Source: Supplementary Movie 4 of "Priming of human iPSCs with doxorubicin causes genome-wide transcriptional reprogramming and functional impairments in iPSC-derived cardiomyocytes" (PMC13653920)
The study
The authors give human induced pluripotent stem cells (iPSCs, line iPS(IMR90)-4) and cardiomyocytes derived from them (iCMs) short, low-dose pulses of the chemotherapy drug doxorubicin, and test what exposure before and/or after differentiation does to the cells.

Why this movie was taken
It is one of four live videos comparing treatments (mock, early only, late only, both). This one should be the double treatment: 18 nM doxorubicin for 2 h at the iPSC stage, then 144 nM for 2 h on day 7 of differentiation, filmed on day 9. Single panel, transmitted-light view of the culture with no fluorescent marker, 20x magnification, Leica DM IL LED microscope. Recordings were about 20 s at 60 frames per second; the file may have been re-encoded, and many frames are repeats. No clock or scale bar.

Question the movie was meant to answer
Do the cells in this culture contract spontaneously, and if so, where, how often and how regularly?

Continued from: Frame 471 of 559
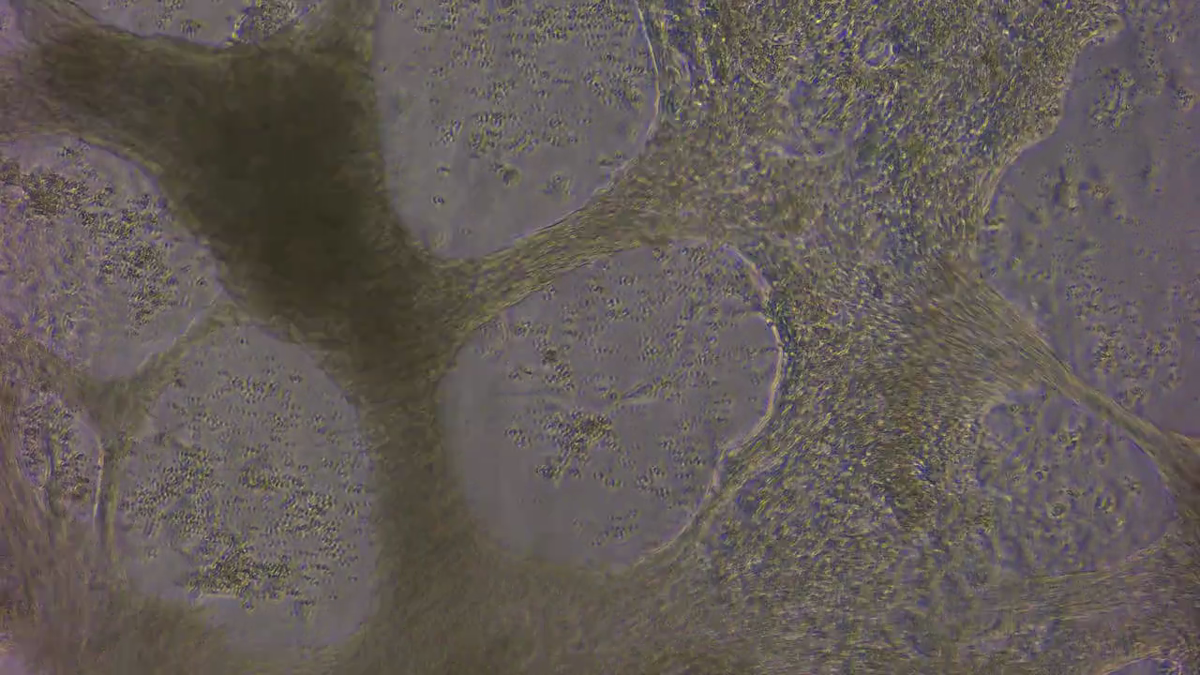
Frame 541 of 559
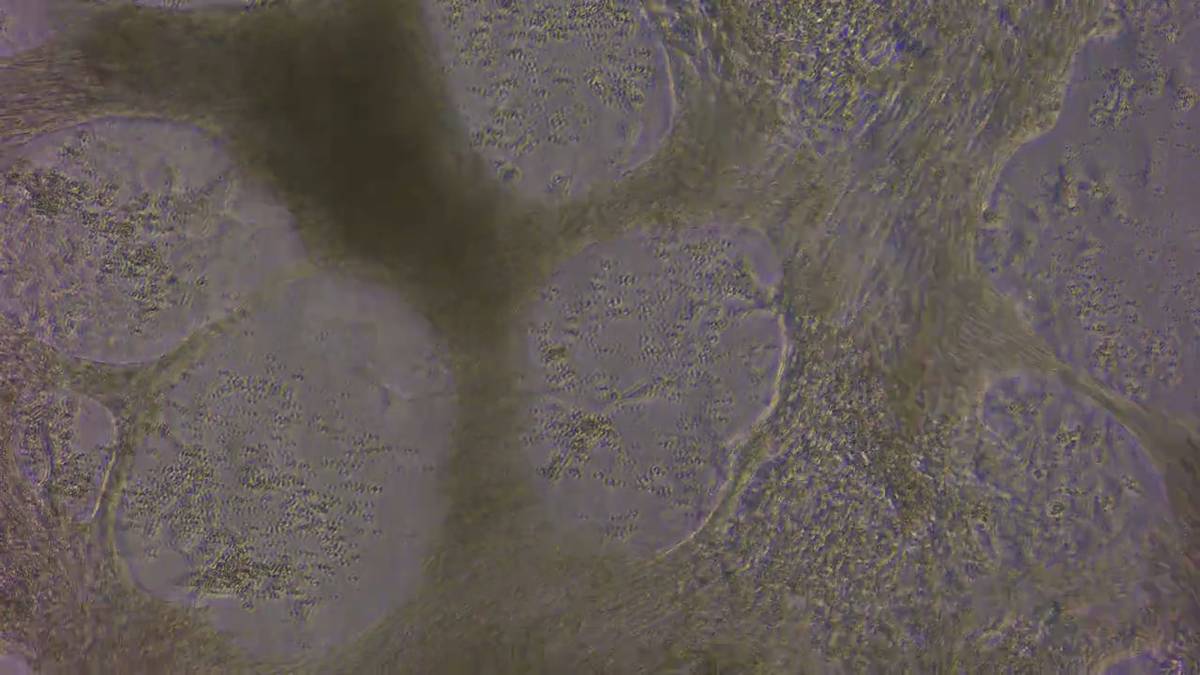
The network relaxes and fires two more full beats, with a return close to rest before each. From its displaced, blurred second phase, the ridge drifts back and regains cell detail. Before the first pull, tissue beyond the far strand and then the sheet lose detail while the ridge is still at rest, so activity again appears first on the far side. The ridge is towed to the dense sheet, swings away, drifts back nearly to rest, and is now close to full pull once more. The upper sheet is streaked, its margin folded, and the thin bridge behind the ridge stretched, while borders beyond the left openings are clearer than in the reversals, so that tissue is probably not yet active.

The first pull comes about 40 frames after the previous beat and the second about 31 frames later. The shorter interval includes a jump: the swing away and its turn flash past in five and two frames, whereas an earlier beat showed the same stages for eight frames each. Allowing for that, the two intervals hardly differ, and faster calcium reuptake need not be invoked. Beating is spontaneous and coupled; a doxorubicin effect cannot be judged from one culture.

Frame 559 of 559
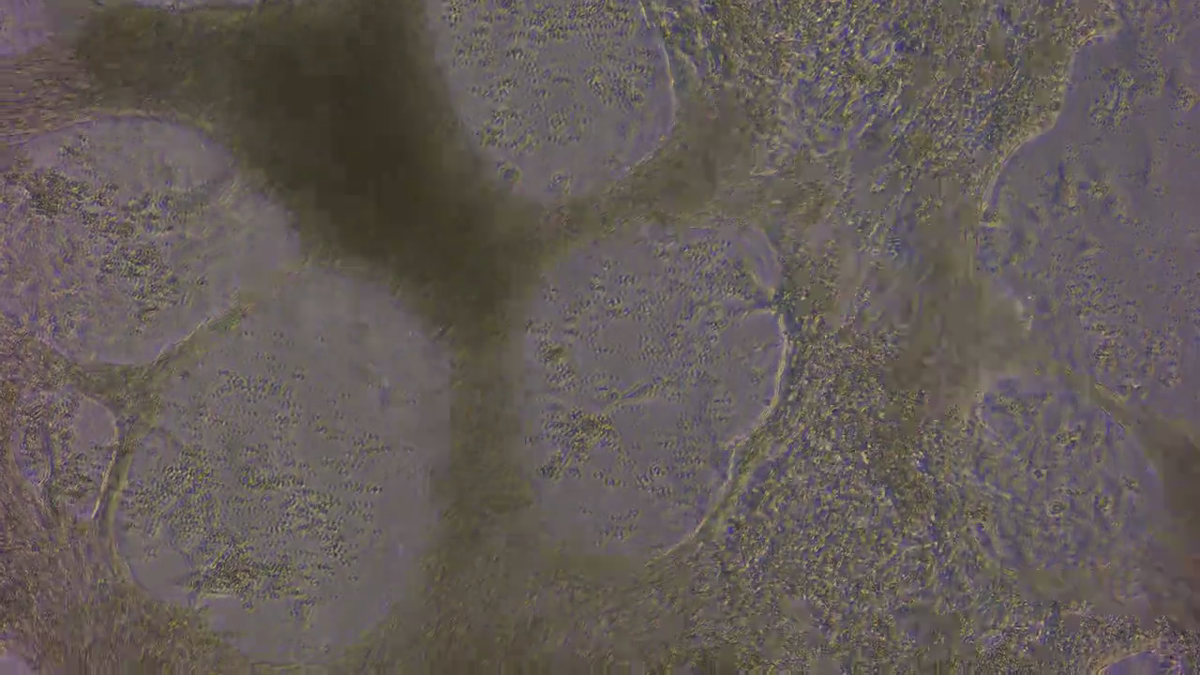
The network completes its beat, relaxes and fires again just before the recording ends. The ridge swings away from the dense sheet, eases back and regains fairly crisp borders, consistent with calcium clearance and crossbridge detachment, and is then towed almost fully back. The far strand and sheet are blurred while borders beyond the left openings are less affected, so the beat has probably again begun on the sheet side.

The two pulls lie only about 25 frames apart, but this is not good evidence for an early beat. The ridge's swing away and its turn occupy one frame each here, against about eight each in an earlier beat, and a premature beat cannot speed up the relaxation before it. The pictures of this cycle match those of the previous one stage for stage, five pictures from pull to pull. The muscle probably beat at an unchanged pace, and the recording dropped time.

The culture therefore contracts spontaneously, as a coupled network with a repeatable sequence. Its rhythm looks fairly steady wherever the recording is continuous, but its exact rate and any doxorubicin effect remain unresolved.

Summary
This iPSC-derived culture behaves as a self-exciting, mechanically coupled muscle network: a dense sheet, a thick ridge and connecting bridges. It probably beats through pacemaker depolarisation, calcium-triggered actomyosin shortening and calcium reuptake, though none of these was measured. The first frames (1-61) show a twitch ending and the next starting on the far side. From frame 63 to the end, the ridge is pulled toward the sheet 14 times, the last still under way at 559.

The cycle repeats. The far strand and sheet lose cell detail while the ridge is at or near rest (61, 143, 206, 495), the ridge is towed over, swings past rest to the other side as tissue beyond it blurs (119, 423), and drifts back to a crisp rest. The far strand also settles before the ridge (335, 431). Sequential contraction with delay is the best reading, with recoil contributing. Clumps in the openings stay put throughout, arguing against fluid sway.

Most pictures are held for eight frames, and a few stages flash past in one to five (159-165, 246, 511-517, 542-543). Blur and streaks largely follow movement, so they do not by themselves show lifting or sustained contraction.

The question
Spontaneous contraction is clear: repeated, local, reversible pulls with recovery between them. They involve nearly the whole network, most strongly the ridge, its bridges, the upper sheet and the far strand, but towed and actively contracting tissue cannot be fully separated.

Where the recording runs without jumps, pulls come about 40 to 56 frames apart, averaging about 46. That is near 78 beats per minute at 60 frames per second, or about 39 if this file plays at 30. The first is likelier, because the paper's other three films, about twice as long, show the same eight-frame holds. Most shorter intervals (151-174, 238-271, 503-559) contain skipped pictures, so the rhythm is fairly steady, apart from one possible early beat at 238.

In the film that should be the mock culture, pulls come about 45 frames apart, and in the two that should be single treatments about 55 to 57. This culture thus beats at about the mock pace, with no obvious loss of rhythm. One field per treatment and inferred file identity cannot show a doxorubicin effect or exclude one. Elsewhere, a single two-day exposure to 156 nM did not significantly change beating rate, whereas repeated exposure caused arrhythmic beating (PMC5065579).

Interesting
1. The far strand and sheet lead the ridge in most beats (61-63, 143-151, 495-503). This could mean a dominant pacemaker on that side and slow conduction through narrow bridges; healthy iPSC-derived monolayers conduct at about 9 to 11 cm per second (PMC7844414), probably too fast for so visible a lag. I am fairly confident of the order, less of its electrical cause; slow force build-up and towing could add to the delay. Calcium or voltage imaging, followed by cutting a bridge or blocking gap junctions, would test it.

2. One beat may be premature: at 230 the sheet starts while the ridge is still displaced, and full pull follows at 238, about 24 frames after the last. It could be ectopic or re-entrant. Confidence is moderate to low, because the recording jumps just afterward. Original timestamped video with field-potential recording, alongside mock cultures, would decide.

3. The stalk sweeps over a nearly clump-free strip, and the sheet margin folds during pulls and smooths afterward (419-423). Suspended muscle may be loading compliant, anchored tissue. The motion is clear; attachment is moderately certain. Side-view or confocal imaging, adhesion staining and brief myosin inhibition would separate suspension, active shortening and passive recoil.

